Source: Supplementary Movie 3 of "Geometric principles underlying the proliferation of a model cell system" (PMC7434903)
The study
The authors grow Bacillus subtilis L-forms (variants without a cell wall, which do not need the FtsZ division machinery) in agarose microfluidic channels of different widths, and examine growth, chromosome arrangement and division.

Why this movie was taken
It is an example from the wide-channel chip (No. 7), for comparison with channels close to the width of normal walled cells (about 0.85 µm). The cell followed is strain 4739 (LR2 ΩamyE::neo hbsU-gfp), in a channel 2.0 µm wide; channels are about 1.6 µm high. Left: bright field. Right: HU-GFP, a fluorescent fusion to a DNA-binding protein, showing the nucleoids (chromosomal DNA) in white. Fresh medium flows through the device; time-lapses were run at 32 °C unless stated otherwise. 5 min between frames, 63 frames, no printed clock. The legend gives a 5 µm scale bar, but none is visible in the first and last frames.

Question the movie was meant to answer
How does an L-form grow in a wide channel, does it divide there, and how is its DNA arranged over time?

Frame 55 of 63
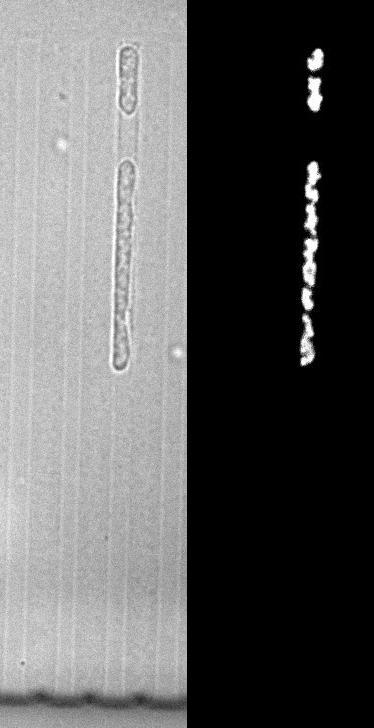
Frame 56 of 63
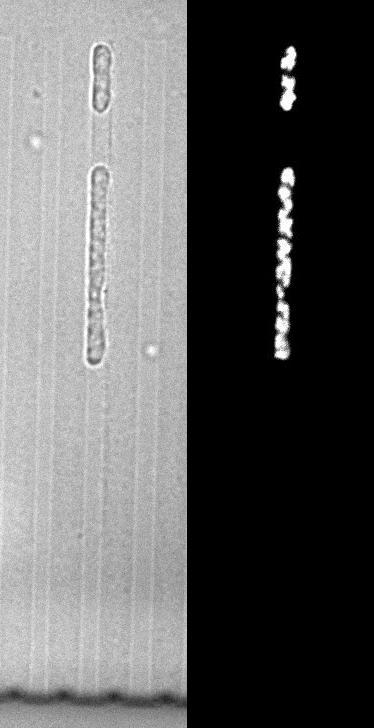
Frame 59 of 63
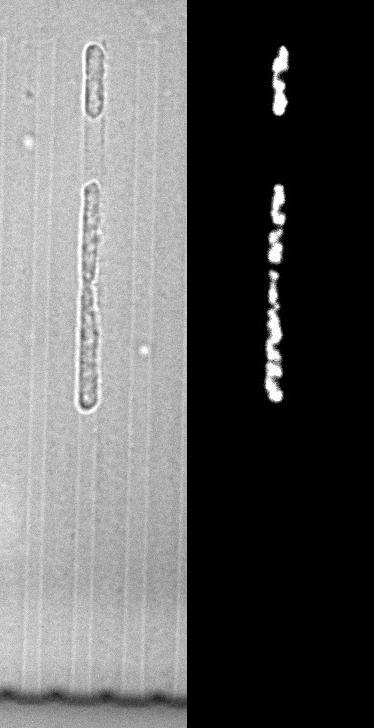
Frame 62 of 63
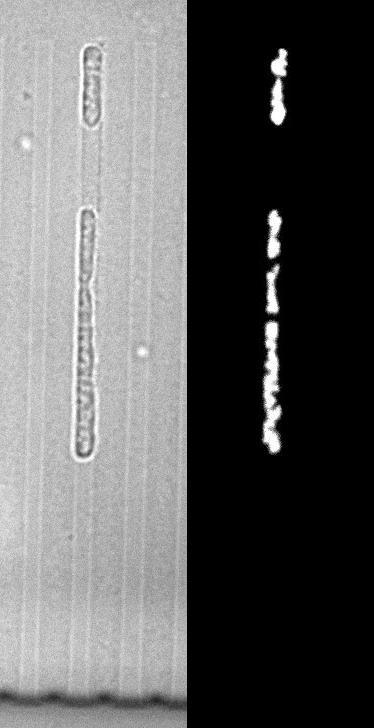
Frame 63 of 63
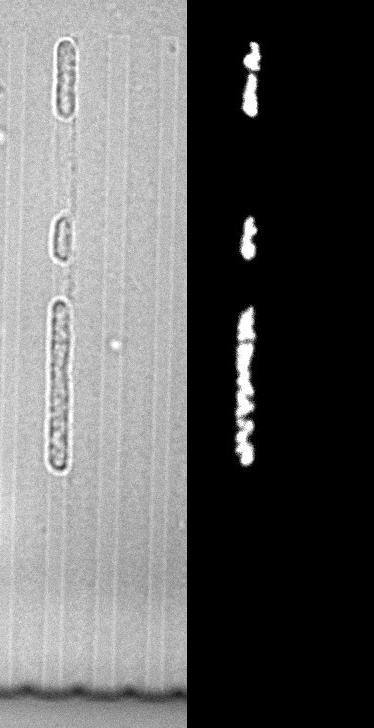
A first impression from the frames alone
The cell passes its contents and DNA through a waist that stays fixed in the channel. Seen: after first moving inward, the waist holds still from about frame 59 while the part inward of it shrinks, the part beyond grows, and HU-GFP gaps cross it from one side to the other. Inference: the constriction behaves as a place that membrane and cytoplasm flow through, not as a fixed patch of specialised membrane. Division driven only by local excess membrane would be expected to travel with the cell, so an external contact or a moving deformation is needed.

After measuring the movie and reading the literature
Wall-less bacterium slides through a fixed dent
In one wall-less bacterium, a dent that began beside a trapped particle stayed at one place in the channel while the cell and its DNA moved through it, and the cell then divided there.

The test that would establish cause, removing the particle or marking the membrane, cannot be run on these movies. What follows is one event in one cell, with one partial repeat.

The reader's observation holds. After registration, the waist stays within 2 px in frames 59-62 by two methods while the inner end moves 23 px and the outer end 46 px outward. The inner lobe shortens and the outer lengthens. One of two tracked DNA gaps crosses the waist. The cell divides there by frame 63. Contents therefore pass through the waist; flow of membrane is untested.

The dent is on one side only. A dark particle appears in the gap of the first division, is pushed by the tip to about y=309 by frame 53 and lies beside the cell at frame 54, where the dent appears. Both then move inward together to about 287. I infer that the particle started the dent. From frame 59 it can no longer be identified, so what holds the dent is unknown.

Several measurements limit this. Of four lasting dents in the movie, three have no visible particle, yet also stay nearly fixed. At y=247-252 the waist holds in frames 31-38 while the tip goes from 474 to 613; uniform stretching would have moved it about 65 px. A left-side dent sat at 287-290 in frames 30-39, and a shallow right-side one at 288-289 in frames 52-53, before the particle was passed. Something at y=287 may thus matter. The walls there were straight before the cell arrived (0.23 px, against -2.34 px for a planted 3 px shift), but the test failed for the later empty channel.

In Movie 8, dent and particle coincide within 5 px in frames 15-20 while the tip moves from 461 to 508. The dent is still at 438 in frame 25, tip at 566, when no particle can be identified. One DNA gap passes it, from 419 in frame 23 to 457 in frame 25. The cell had not divided there by the end, so of two particle-linked dents one divided.

A stationary waist does not contradict division by excess membrane, since contact could choose only the place. The paper already suspects debris and casting flaws and mentions DNA passing through invaginations (and the Movie 7 description). This is a measured example, useful mainly as a caution when reading division sites from these chips.

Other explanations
1. Something fixed at y about 287 (wall flaw, or residue left by the first cell): 0.2. For: left dent there in frames 30-39 and shallow right dent at 52-53. Against: in frames 1-9, before the cell reached it, both walls are straight there to 0.23 px, while a planted 3 px shift reads -2.34, so no visible casting flaw at the start. Residue laid down later is untested: the same measurement failed in frames 42-49 (right-wall scatter 2.3 px). It also does not explain a dent that begins at 313-317 with the particle.
2. Spontaneous deformation driven by excess membrane: 0.15. For: 3 of 4 dents in this movie have no visible particle. Against, for this dent: it begins beside the particle and moves with it.
3. Division patch carried by the cell: contents and 1 of 2 DNA gaps pass the waist, so it is not fixed to them. Membrane is unlabelled, so not formally excluded.
4. Drift or cropping: unlikely. The re-crop at 55/56 shifts x by about 26 px, but fixed spots and gutter agree in y.

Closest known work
PMC7434903 (opened; the source) is the nearest: it reports constrictions that persist, DNA passing through invaginations, and suspects debris or casting flaws. Left as new: one measured case of a dent that begins at a visible particle, moves with it, then stays fixed while the cell passes through and divides, plus one particle-linked dent in Movie 8 without division.
PMC5390494 (opened, passages only): L-form division from excess surface area; no obstacle in the passages read.
PMC5123018 and PMC4244569 (abstracts only): L-form vesicles, pearling and membrane synthesis; no channel obstacle in the abstracts.
PMC10786721 (abstract only): animal cells squeezing through constrictions built into a device.
Six searches showed no closer paper; the search covers titles and abstracts of open papers only.

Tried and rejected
First debris tracker drifted on to channel walls; redone. Movie 8 edge detection failed twice, remeasured; only gap positions of a check are kept. Movie 8 y values in a check are about 16 px lower than in checks, and my first report mixed them; all Movie 8 values here use the a check scale. Movie 8 frame 22 is misaligned and not used. A check's particle track for frames 50-52 follows the cell tip, not the particle; positions there come from the crops of a check. A check's dot score does not by itself identify a particle: 8.0-10.4 beside the dent in frames 56-58 and 5.1-5.7 in 59-62, but 4-7 also at the right y about 110 dent after frame 41 where no particle was seen. My earlier statement that the cell had grown through y 287 without a lasting dent was wrong.

